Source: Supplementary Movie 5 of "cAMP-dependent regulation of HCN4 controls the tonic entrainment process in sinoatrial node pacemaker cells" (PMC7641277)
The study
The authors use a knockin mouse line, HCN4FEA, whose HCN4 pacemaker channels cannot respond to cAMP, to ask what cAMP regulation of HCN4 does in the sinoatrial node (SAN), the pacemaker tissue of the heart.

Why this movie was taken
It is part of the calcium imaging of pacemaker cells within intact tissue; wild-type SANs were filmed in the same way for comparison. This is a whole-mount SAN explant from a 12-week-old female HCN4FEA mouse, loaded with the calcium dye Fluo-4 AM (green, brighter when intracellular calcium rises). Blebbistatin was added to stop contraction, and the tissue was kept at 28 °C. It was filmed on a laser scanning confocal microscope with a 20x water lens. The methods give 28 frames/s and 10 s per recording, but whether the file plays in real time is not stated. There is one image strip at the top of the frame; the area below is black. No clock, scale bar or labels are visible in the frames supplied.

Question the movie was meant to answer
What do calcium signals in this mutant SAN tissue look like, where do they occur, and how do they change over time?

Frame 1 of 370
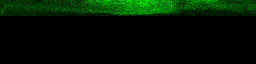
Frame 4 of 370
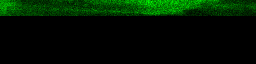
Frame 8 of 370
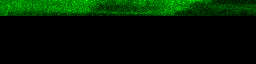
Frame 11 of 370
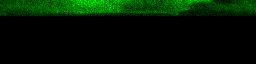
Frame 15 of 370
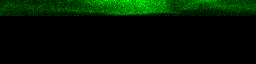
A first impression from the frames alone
A stationary border may separate a nearly synchronous cell from a wave-carrying cell. The trailing edge of the Fluo-4 signal lies about one third of the way along the strip in frames 1, 15, 43, 85, 116, 201, 243 and 359, although the front ahead of it varies in position. The abrupt first rise also stops near there (front near this place in frames 8, 22, 64 and 95), and beyond it the front advances slowly. A continuous wave in uniform tissue should not change both rise and decay behaviour at one fixed place. Inference: this may be a cell border, with a cell that rises almost all at once, as after an action potential, driving a neighbour that responds only with a travelling calcium wave. The study group reports firing and non-firing cells side by side in the node, so this could be a rare direct view of such an interface. The notes treat the speed change as part of one path and do not locate a fixed border.

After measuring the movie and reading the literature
Pacemaker calcium wave slows at one fixed place
In one strip of mutant pacemaker tissue, a calcium wave slowed sharply near the same place in nearly all of 26 beats, but its apparent stationary tail is mostly a fixed brightness step, and no test here can show that the slowing place is a border between a firing and a non-firing cell.

The main limit comes first: nothing here marks membranes or voltage, so neither a cell border nor a firing cell can be tested. What can be tested is where and how the calcium signal changes its travel, in one strip, over 26 beats.

It does change. Averaged over beats, the signal enters at 17 px/frame, appears almost together along x 28-66, then travels at about 9 px/frame. The break is at x=66 (64-69) and is absent from a synthetic uniform wave. In single beats, 23 of 26 breaks fall within x=56-80 (sd 8.3 px), and two slopes fit better than a quadratic in 25 of 26. That part of the observation holds.

The stationary trailing edge does not. All 8 cited frames fall at similar phases. With resting brightness normalised, the tail moves steadily through the place; what stays put is a diastolic brightness step steepest at x=83. A fixed decay step is not established. The front in the 4 cited frames has already passed the break.

Does the flat stretch behave like a cell fired by an action potential? Mostly not. A travelling front precedes it by 1.6 frames. Its rise takes 1.3-1.4 frames against 0.9 for Movie 4 global transients. It is simultaneous only along the strip: onset runs later down the rows, opposite to the scan-order gradient in Movie 4. That correction assumes equal scanning, and row gradients differ among zones, so I give it modest weight.

For a junction, timing varies more beyond the break than noise allows: sd 0.83 frames at x 84-92 against 0.27 before it and 0.22 in a no-jitter synthetic. Against a sharp junction, this variability builds over about 25 px and later shrinks. The interval test for driving was null, with little power. One cell with a side-entering or second initiation zone, or overlapping cells, would serve as well. Movie 6 also shows a flat zone followed by slowing, but its 6 events have no common break and are noisy. No clear repeat was found in the 5 other movies.

The paper describes an end-to-end wave and plots three regions in Fig. 6d; its supplementary legends contain no calcium figure. The nearest work I opened reports axial waves beside normal transients in intact mouse node. What is left as new is one repeatable slowing place. I put the full reading, a firing cell relaying to a wave-only neighbour, at 10%. Frame timing is uncertain: Fig. 6d implies about twice the stated rate.

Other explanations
1. Reader's reading, an AP-fired cell driving a wave-only neighbour across a border: about 10%. For: repeatable break (23 of 26 beats), real extra jitter beyond it, same rhythm on both sides (phase coherence with the left edge 0.99 at x 28-66, 0.94-0.95 beyond). Against: preceding travelling front, sideways gradient, slower rise than Movie 4, null driving test, jitter rising gradually; flat stretch only about 21 um long by the Fig. 6d scale bar (inference).
2. One cell: the flat stretch is a merged or second initiation zone, or a wave arriving from the side or out of plane; the rest is its axial wave: about 40%. For: sideways gradient; Movie 6 events have a flat zone of similar length followed by slow spread. Against: Movie 6 breaks scatter over 50 px in 6 events whereas here 23 of 26 lie in 24 px.
3. Optical overlap of cells or layers at x 66-90: about 25%. For: diastolic brightness changes from x=70 to 95 (steepest 83), brightest in upper rows. Against: rows 6-10 have the break at 66, as do rows 1-5 at 68.
4. Artefact: under 5% for the rise break (synthetic control, Movie 4). About 90% for the 'stationary trailing edge' (brightness step, 8 of 8 frames at like phases).
The rest is unassigned.

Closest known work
Nearest: PMC13174630 (opened, passages): intact mouse SAN; cell-width calcium waves along cell length give rhythmic low-frequency signals, beside AP-induced transients and non-firing cells. Same: axial waves among normal cells. Different: no fixed place of slowing in the passages read; not this mutant.
PMC7641277 (source, opened): same movie, described as one end-to-end wave.
PMC6062622 (opened, passages): rat trabeculae; waves in neighbouring myocytes synchronise; AP-triggered release near-simultaneous. Ventricle, drug-induced, no fixed interface.
PMC4290493 (opened, passages): whole mouse heart, labelled borders, calcium kinetics differ between adjacent ventricular myocytes; notes wave transmission between cells is known and uncommon at baseline.
PMC8191466 (opened): no matching calcium-wave passage found.
PMC9665107 (Bychkov 2020): could not be opened.
Left as new: only the repeatable slowing place in this one strip, with its beat-varying latency.

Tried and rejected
Stationary trailing edge: rejected. Fixed decay step: not separable from a smooth curve. Pipeline bias: rejected with a synthetic uniform wave. Jitter as pure noise: rejected with a no-jitter synthetic, but a sharp jump of jitter at one line also rejected. Driving test by interval correlation: null and low power. Movie 6 as evidence of gradual slowing: withdrawn, fits too noisy. Similarity of sideways and axial slowness: dropped as support, row slopes vary between zones. Movie 3 residual map unusable. First 2-D bootstrap script failed and was rerun.

